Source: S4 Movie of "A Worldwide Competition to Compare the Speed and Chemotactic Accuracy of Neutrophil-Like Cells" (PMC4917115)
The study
Teams submitted engineered or drug-treated Dictyostelium or HL60 cells (a human promyelocytic line differentiated with DMSO into neutrophil-like cells), which were raced in microfluidic mazes and tracked.

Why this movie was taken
It shows the unmodified control HL60 cells (ATCC CCL-240), for comparison with a team's modified HL60 line. Brightfield is overlaid with fluorescence in green, which marks the cells; the caption says CellTracker Green, the methods say Hoechst for HL60. Single view of one racecourse, with part of a neighbouring one: loading side at left, maze of channels (5 µm wide, 10 µm high, fibronectin in the medium) in the middle, then four straight parallel channels to the chemoattractant reservoir (10 nM fMLP) at right. Cells were kept at 37°C. The clock runs 00:00 to 02:45, read here as hours:minutes, about 5 min per frame over 34 frames. Scale bar 100 µm.

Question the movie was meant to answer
How do unmodified HL60 cells behave in this racecourse with a chemoattractant source at one end, where do they go, and when?

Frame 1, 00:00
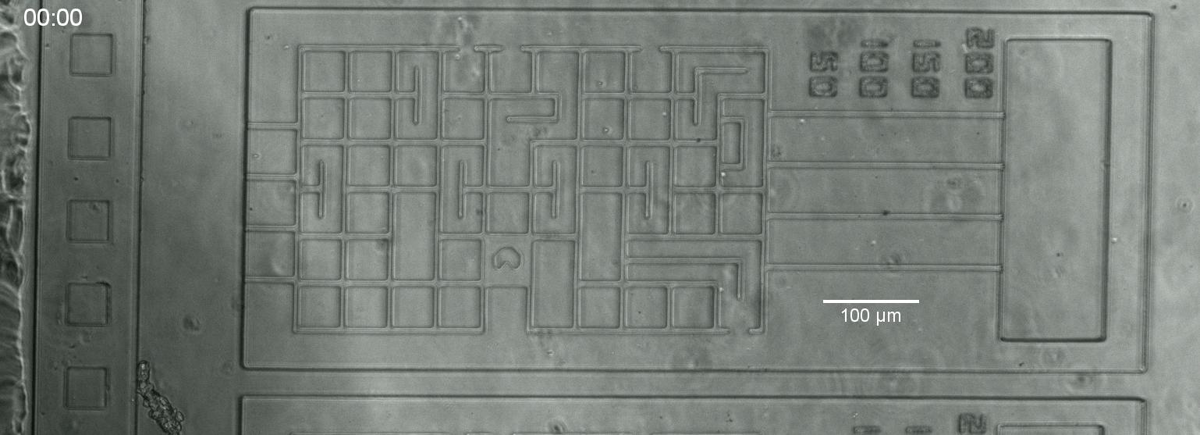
HL60 cells differentiated with DMSO behave much like neutrophils: they crawl by amoeboid motion and read formyl peptides such as fMLP, a mimic of bacterial debris, through the G-protein-coupled receptor FPR1. In cells of this type, receptor signalling through Gi, PI3K and Rac drives actin polymerisation at a leading edge, while RhoA and myosin II contract the rear. In a 5 by 10 µm channel, a cell probably fills much of the cross-section, so it can push against the walls and needs little adhesion, and its choices reduce to which branch to take at each junction.

The fMLP diffusing from the end reservoir should form a gradient through the straight channels and the maze, weaker in dead ends and longer detours. The race therefore tests two separate abilities of the unmodified cells: crawling speed, and accuracy in choosing the branches that lead up the gradient.

For now the course is unoccupied. No labelled cell is evident in the loading lane, the maze, the exit channels or the reservoir, so any cell seen there later must have arrived after this point. The gradient itself is unlabelled, and whether it is already established cannot be judged from this frame.

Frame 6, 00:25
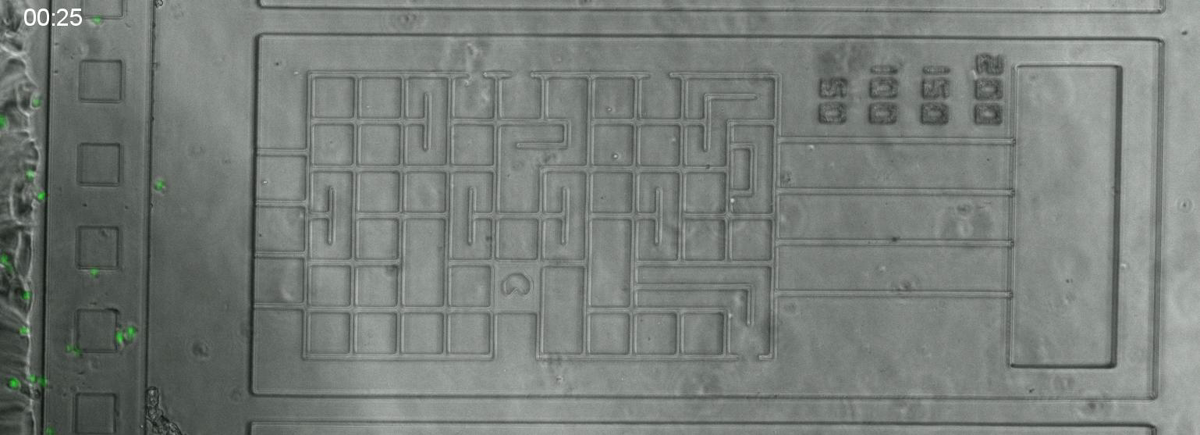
The HL60 cells are now reaching the loading side of the racecourse, but none has entered the maze. The first labelled cell appears at its outer edge at 00:10, a few more follow by 00:15, and roughly fifteen, some clustered, lie along that edge and among the pillars by 00:25. One or two have passed the pillar row.

This arrival need not be chemotaxis. A rounded, oversized cell or clump lies well beyond the pillars at 00:20, although no labelled cell in view was within about 150 µm of it at 00:15; its arrival implies about 30 µm/min, about twice the 15 µm/min that primary neutrophils average toward this attractant in mazes (PMC5789854). By 00:25 it has gone, and the nearest candidates, a pair beside a pillar, lie about 80 µm back. That step alone suits crawling, but it leads away from the maze. Some cells are therefore probably still loosely attached and carried by fluid, although five-minute sampling prevents certain matching.

Settled cells would next have to adhere, probably on fibronectin through integrins, and polarise. With the channels still empty, nothing yet shows whether fMLP is steering them.

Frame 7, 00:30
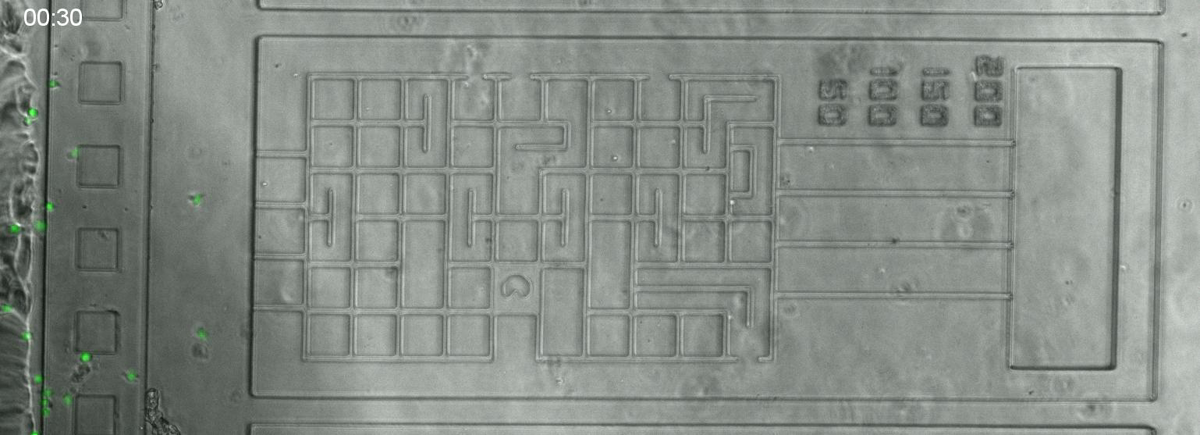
The leading HL60 cells are now probably crawling rather than drifting. Two lie in the open stretch between the pillars and the maze entrances, where only one had reached the near edge at 00:25. If that cell is the upper of the two, it advanced about 42 µm, or 8 µm/min. The lower could come from the pair beside the pillar, which has gone; that would need about 16 µm/min. Both rates suit HL60 migration, and the irregular outlines of the lead cells suggest protrusions, whereas the cell left at the pillar is still round.

Steering by fMLP would explain the forward moves, but so would random crawling or residual flow: another cell near the pillars, perhaps the pair's other member, lies off to the side instead. Matches over five minutes remain tentative. Most cells are still at the outer edge, so the population is staggered, perhaps through uneven adhesion or polarisation. The maze remains empty.

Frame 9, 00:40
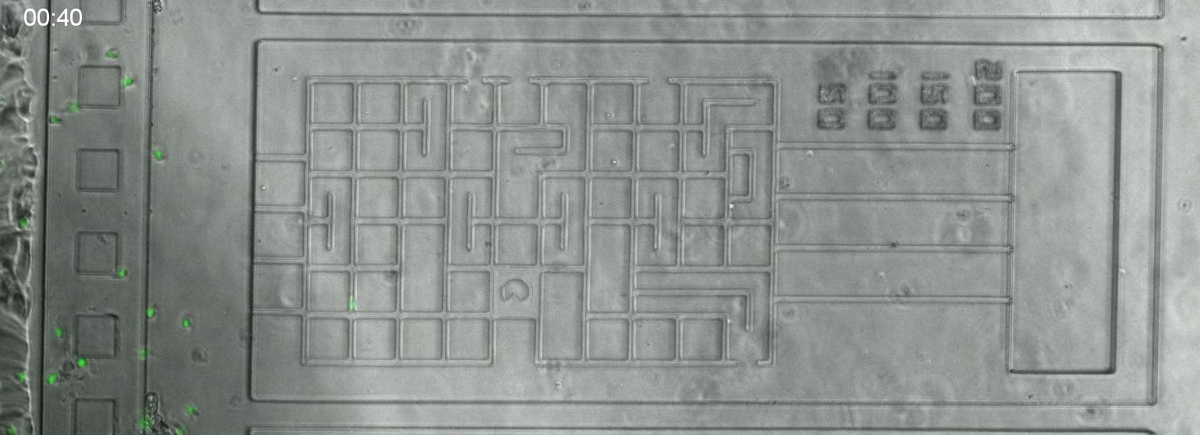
The first HL60 cell is now in the maze: at 00:40 one is confined and elongated in a crosswise channel, two columns in and close to a junction. Its lengthened shape fits a cell squeezing through a narrow channel. It may be the upper of the two lead cells, which crawled toward the entrances at about 9 µm/min until 00:35 and is then gone from the open stretch. That match requires about 30 µm/min in a straight line, and about 36 µm/min along the channels, so either confinement sped it up, flow helped, or it is a different cell.

Entry fits fMLP guidance, but this cell lies across the course axis, so it may be sampling branches. The lower lead cell had left its place by 00:35, with cells back at the ledge beyond the pillars, so some reversal is possible. Others are slower: one on that ledge barely moves between 00:35 and 00:40, and the round one at the pillar remains. Responsiveness therefore looks uneven, perhaps through variable differentiation or adhesion.

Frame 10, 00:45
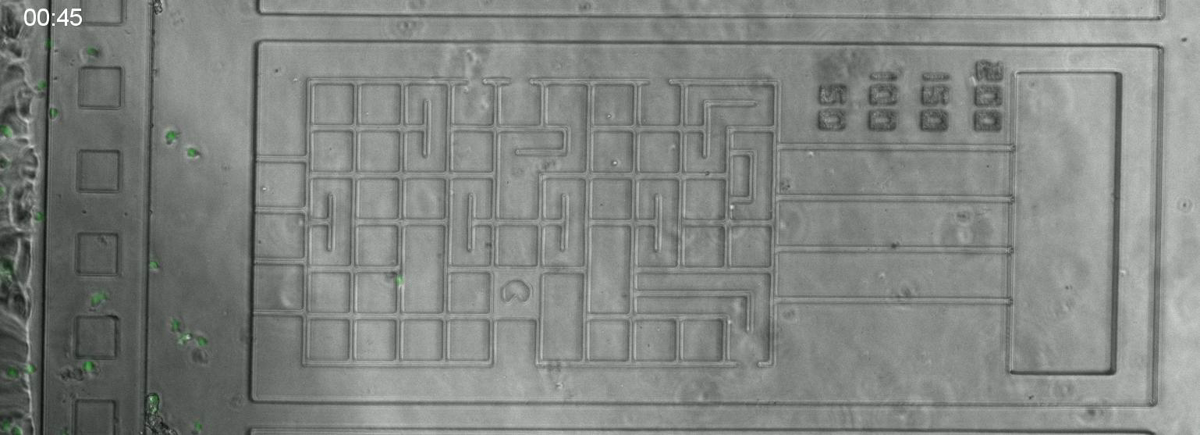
The lead HL60 cell has kept migrating through the maze and is one column nearer the fMLP. It is the only labelled cell there, so the match is fairly secure. Going around the block either way is roughly 90–100 µm, or 18–20 µm/min, a plausible crawling speed that needs no flow. Its net gain fits chemotaxis, but it is again in a crosswise channel, so one step cannot separate gradient sensing from exploration.

More cells are leaving the pillars. Three now lie close together in the open stretch where there was one; both nearby ledge cells have gone and could be the newcomers. A cell beside a pillar probably reached the ledge, and two others lie out beyond it farther along. The slow ledge cell I read as poorly responsive may therefore only have paused, perhaps before polarising. Several advancing cells have irregular, probably protrusive outlines, whereas a rounded cell beside a pillar has barely moved, so responses remain uneven.

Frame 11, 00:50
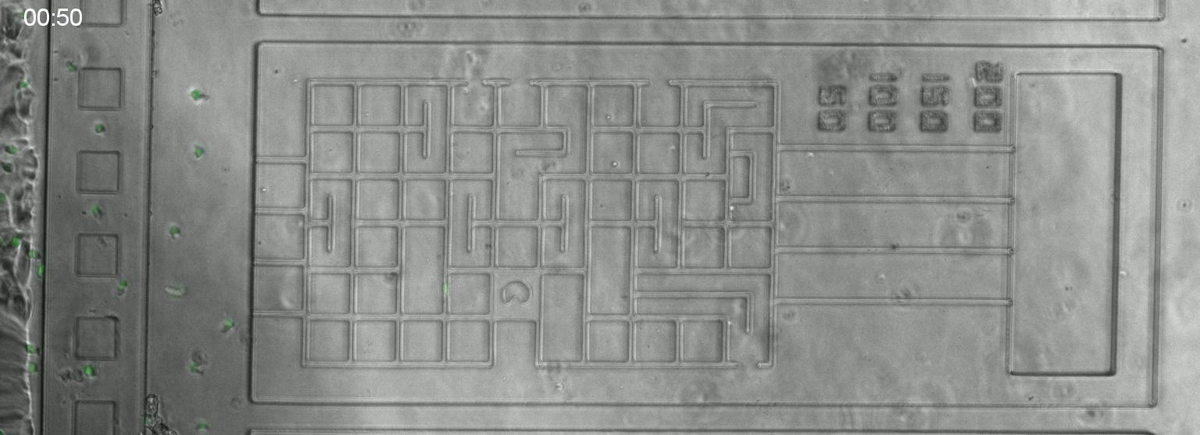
The lead HL60 cell has gained another column and is still the only labelled cell in the maze. It now lies near the same level in the next crosswise channel. The block between is unbroken, so the shortest route is roughly 110 µm, or 22 µm/min. Two successive gains make persistent migration up the course likelier than random exploration, which fits fMLP guidance, though a polarised cell can persist without a gradient.

Behind it, progress is less directed. The trio has dispersed: one cell probably advanced about 35 µm and is near a maze entrance, while the likely matches for the others lie off to either side. Of the upper pair, one probably crawled about 50 µm, mostly sideways, and the other barely moved despite an angular, probably polarised outline. Fast crawling and accurate steering are therefore separable here, perhaps because the gradient is shallow in this open stretch. More cells are entering the pillar row, so recruitment continues.

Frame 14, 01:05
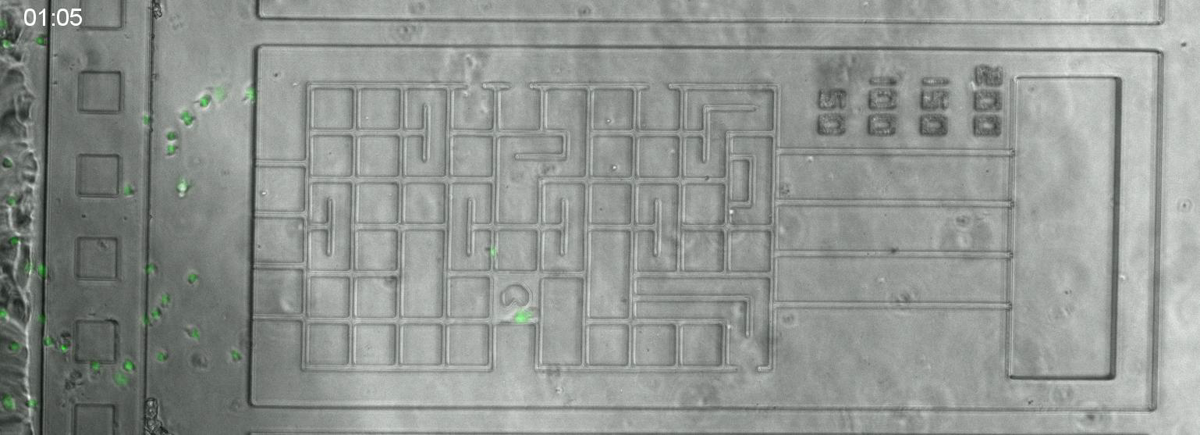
A second HL60 cell is now racing through the maze while the first doubles back. The lead cell gained two more columns by 01:00, but at 01:05 its likely match lies one column back, in a crosswise channel. This weakens my reading of steady upward persistence: perhaps the gradient was ambiguous at a junction, or the cell repolarised to explore.

The second, brighter cell appears deep in a lower channel at 01:00, then advances about 110 µm by 01:05 (roughly 22 µm/min), ending slightly ahead. It was not evident in the maze at 00:55, so its entry was unusually fast, flow-assisted or missed.

Recruitment accelerates: the open stretch now holds over a dozen cells. Several form a slanting file toward the course's outer corner, away from the nearest maze entrance. Neutrophils can relay signals through leukotriene B4, on which their convergence toward formyl peptide in mazes depends (PMC5789854), but residual flow, a neighbouring course's gradient or chance could also align them. No cell has reached the exit channels.

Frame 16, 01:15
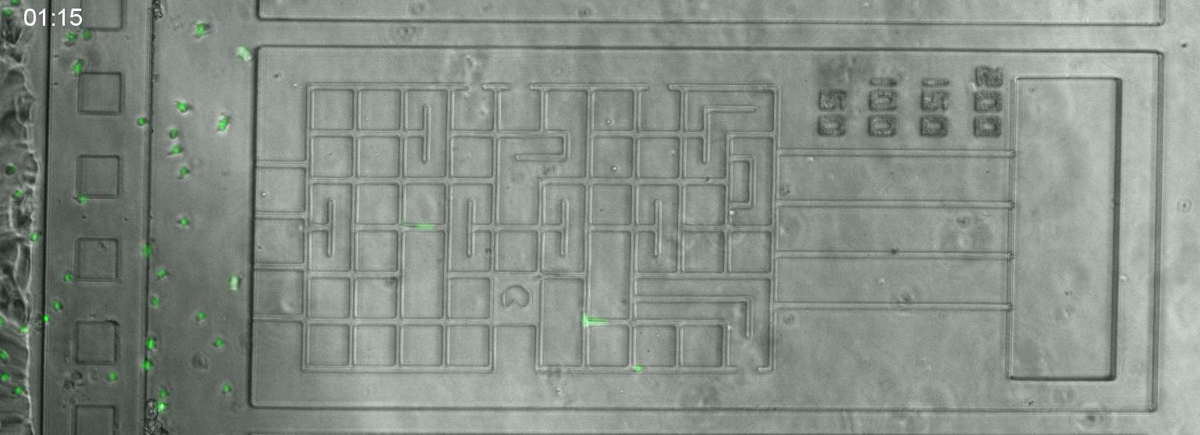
The two leading HL60 cells are again moving toward the fMLP, by different branches. The dimmer cell, the likely match for the one that had doubled back, covered roughly 110, then 135 µm in the two five-minute steps (about 22, then 27 µm/min) and now leads along the outermost lower channel. If the matches hold, its reversal was a brief detour. The brighter cell went about 100 µm, then only about 55 µm, slowing where it straddled a junction at 01:10 with extensions into several branches. By 01:15 it had committed to one arm and was extending up-course at the next junction. Competing actin-rich fronts, which HL60 cells resolve only late and by retracting the loser (PMC10150694), would probably explain the delay.

A third, elongated cell is now in the maze. Coming from the nearest entrance cell would require about 47 µm/min, so flow or a missed entry is possible.

The slanting file has broken up, with some cells near or past the outer corner, which weakens the case for sustained relay. The exit channels remain empty.

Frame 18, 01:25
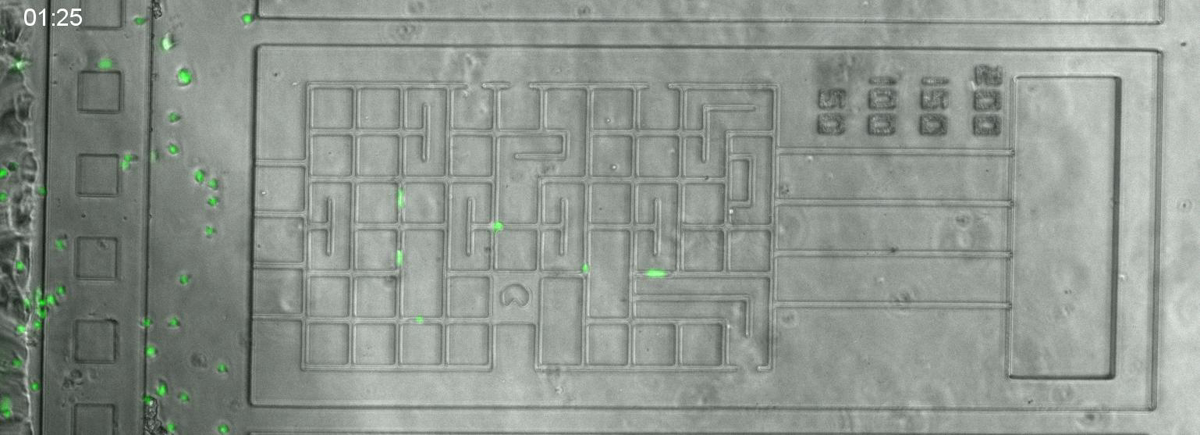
Entry into the maze has doubled the field from three cells to six, while the leaders have abandoned the outermost lower channel. At 01:20 three HL60 cells occupy three entrance routes; if matched correctly to the three new cells inside at 01:25, they travelled about 23–36 µm/min. They then turned crosswise or ran straight, so the common fMLP source has not imposed a common path.

The bright leader dropped into the outermost channel by 01:20, then probably climbed about 90 µm and now extends up-course along a higher branch. The dim leader is not separately visible at 01:20, perhaps overlapping the bright one. Its likely match then lies a column back, weakening my reading of its earlier reversal as an isolated detour. That lower block appears closed up-course, so a weak fMLP gradient there could explain both departures, but contact between the cells could too.

The third cell gained nearly two columns over ten minutes, at about 16 µm/min on average. The exit channels remain empty.

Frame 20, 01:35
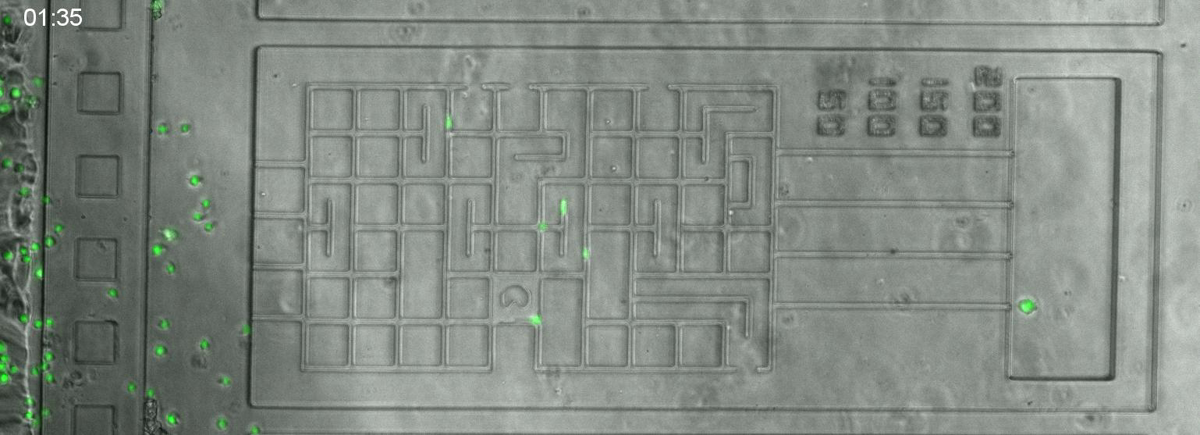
The first HL60 cell has reached the fMLP reservoir. The bright leader, the likely match, followed its higher branch out of the maze into the lowest exit channel by 01:30, then crossed to the reservoir by 01:35. Its route implies about 38, then 46 µm/min, faster than it managed in the maze, perhaps because it meets few or no junctions where competing fronts must be resolved, and possibly a steeper gradient. Such speeds mean my flow-or-missed-entry explanations for earlier fast matches are not required, although primary neutrophils average only about 15 µm/min toward formyl peptide in mazes (PMC5789854), so some flow assistance cannot be excluded. In the reservoir it is round, probably because it has lost confinement and a directional cue.

Its success was not shared. Three cells remain clustered mid-maze: one apparently shuttles between arms of a blind spur, one stays near that spur's opening, and the dim cell probably advanced, then turned back. Blind channels should carry little gradient, so local search is likely. Two others cover about 31–41 µm/min along upper and lower routes, so fast crawling is common, but accurate routing is not.

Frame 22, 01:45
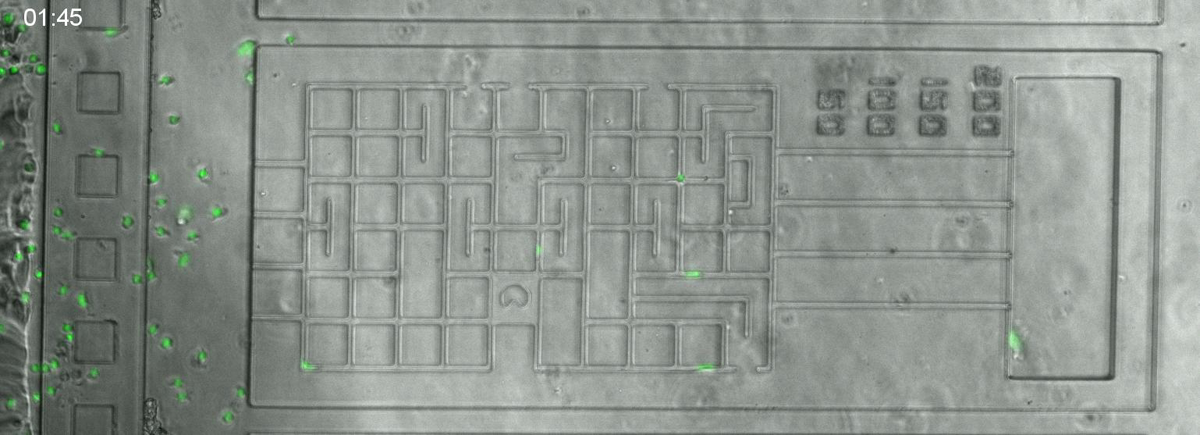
The reservoir HL60 cell has switched from racing to slow local crawling: it creeps at about 4 µm/min along the wall beside its exit and is elongated again by 01:45, so its rounding was only temporary. The fMLP there is probably nearly uniform, leaving motility without direction, though receptor desensitisation could contribute.

The mid-maze cluster has broken up. No cell occupies the blind spur by 01:40, so that dead end delays cells rather than trapping them. The dim cell is the simplest match for one that appears on the upper route: it would have run straight along its crosswise channel at about 25 µm/min, then up-course at about 28 µm/min, whereas the earlier upper-route cell would have needed over 50 µm/min. Other matches are uncertain, because one cell has jumped far ahead at 01:45 onto what is probably the winner's branch, and every candidate would need 40 µm/min or more. The lower cell ran up-course at 20–24 µm/min, but along the outermost channel the earlier leaders abandoned, so local persistence can override efficient routing.

A cell at the maze's entry-side lower corner is either a newcomer or a fast reversal. The exit channels are empty, so there is no second finisher yet.

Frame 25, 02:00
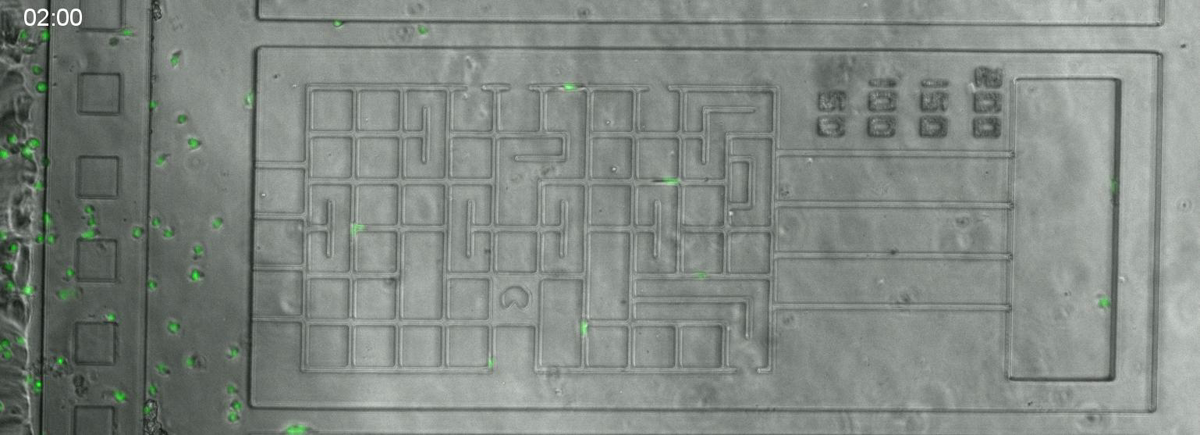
A second HL60 cell has finished, so the route to the fMLP is repeatable for unmodified cells, though still rare. At 01:50 it is in the lowest exit channel, the winner's own, and by 01:55 two cells share the reservoir. If it was the cell on the winner's branch at 01:45, the nearest candidate in the maze, it covered about 330 µm at nearly 70 µm/min. That is much faster than the winner's own exit run, so flow assistance or a mismatch is likely.

Both finishers lie near the reservoir's far wall by 02:00, and some matches imply 10–30 µm/min. My reading of slow local crawling there described only a pause: the cells stay motile, perhaps roaming in a nearly uniform attractant.

The cell in the outermost lower channel barely advanced, then probably retreated about 130 µm by 01:55 and a further 55 µm, supporting a closed, weakly graded block there. Six cells now occupy the maze, including one on the topmost channel, so routes remain diverse; the exit channels are empty again.

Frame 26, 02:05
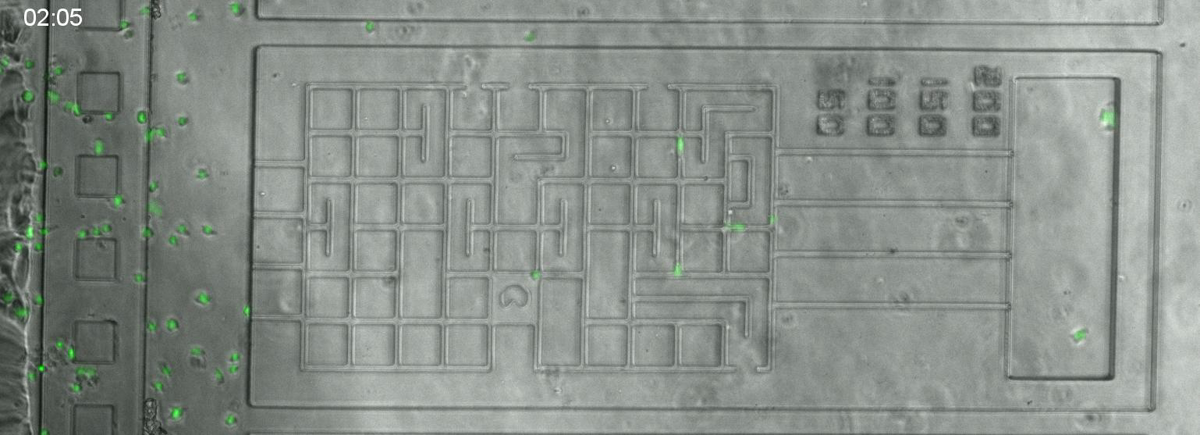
The HL60 cells inside the maze have shifted toward the fMLP end. Two now sit at its exit-side edge, one in the last crosswise channel between the middle exit lines and one spread across the junction just before it, apparently extending arms into several branches. If they came from the cells nearest that edge at 02:00, they crawled about 23–25 µm/min. Both finishers used the lowest exit, so a different exit may now be in play, though the exit channels are still empty.

The outermost lower channel and the entry-side half have emptied. The retreating cell has probably left the closed block, either up-course at about 29 µm/min, as its brightness suggests, or back to mid-maze at about 21 µm/min, so that block seems to cost time rather than trap cells. Matches there are uncertain, and one of the six cells is unaccounted for.

In the reservoir the two finishers move in opposite directions at roughly 14 and 9 µm/min, which supports roaming without a shared cue. One cell has reached the lowest entrance, while many linger in the open stretch, so finding an entrance probably still limits recruitment.

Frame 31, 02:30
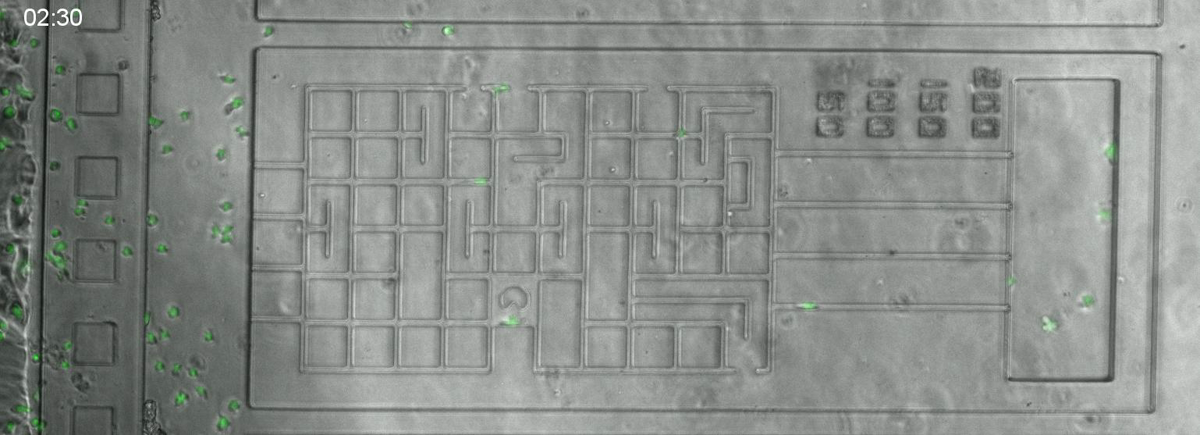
The four HL60 cells nearest the maze's fMLP end have all finished, then some finishers apparently begin to leave. By 02:10 the upper three exit channels hold four cells, and three of these are in the reservoir by 02:15; the last probably arrives by 02:20. Their likely matches crawled about 25–40 µm/min to the exits and up to about 50 µm/min along them. The dimmest of them may be the maze's first entrant, whose long search would then have ended in success. Finishing is therefore no longer rare, nor tied to the lowest exit.

Six cells then occupy the reservoir and exit channels in every frame, while one or two reappear inside the channels. By 02:30 one lies near the maze end of the lowest exit. The four maze cells at 02:25 all have closer matches, so it probably backtracked from the reservoir at about 45 µm/min. Weakened gradients, receptor desensitisation or wall-following could explain this; arrival does not hold cells there.

Four later entrants explore divergent routes, one pausing on the topmost channel, while most cells still linger outside the entrances.

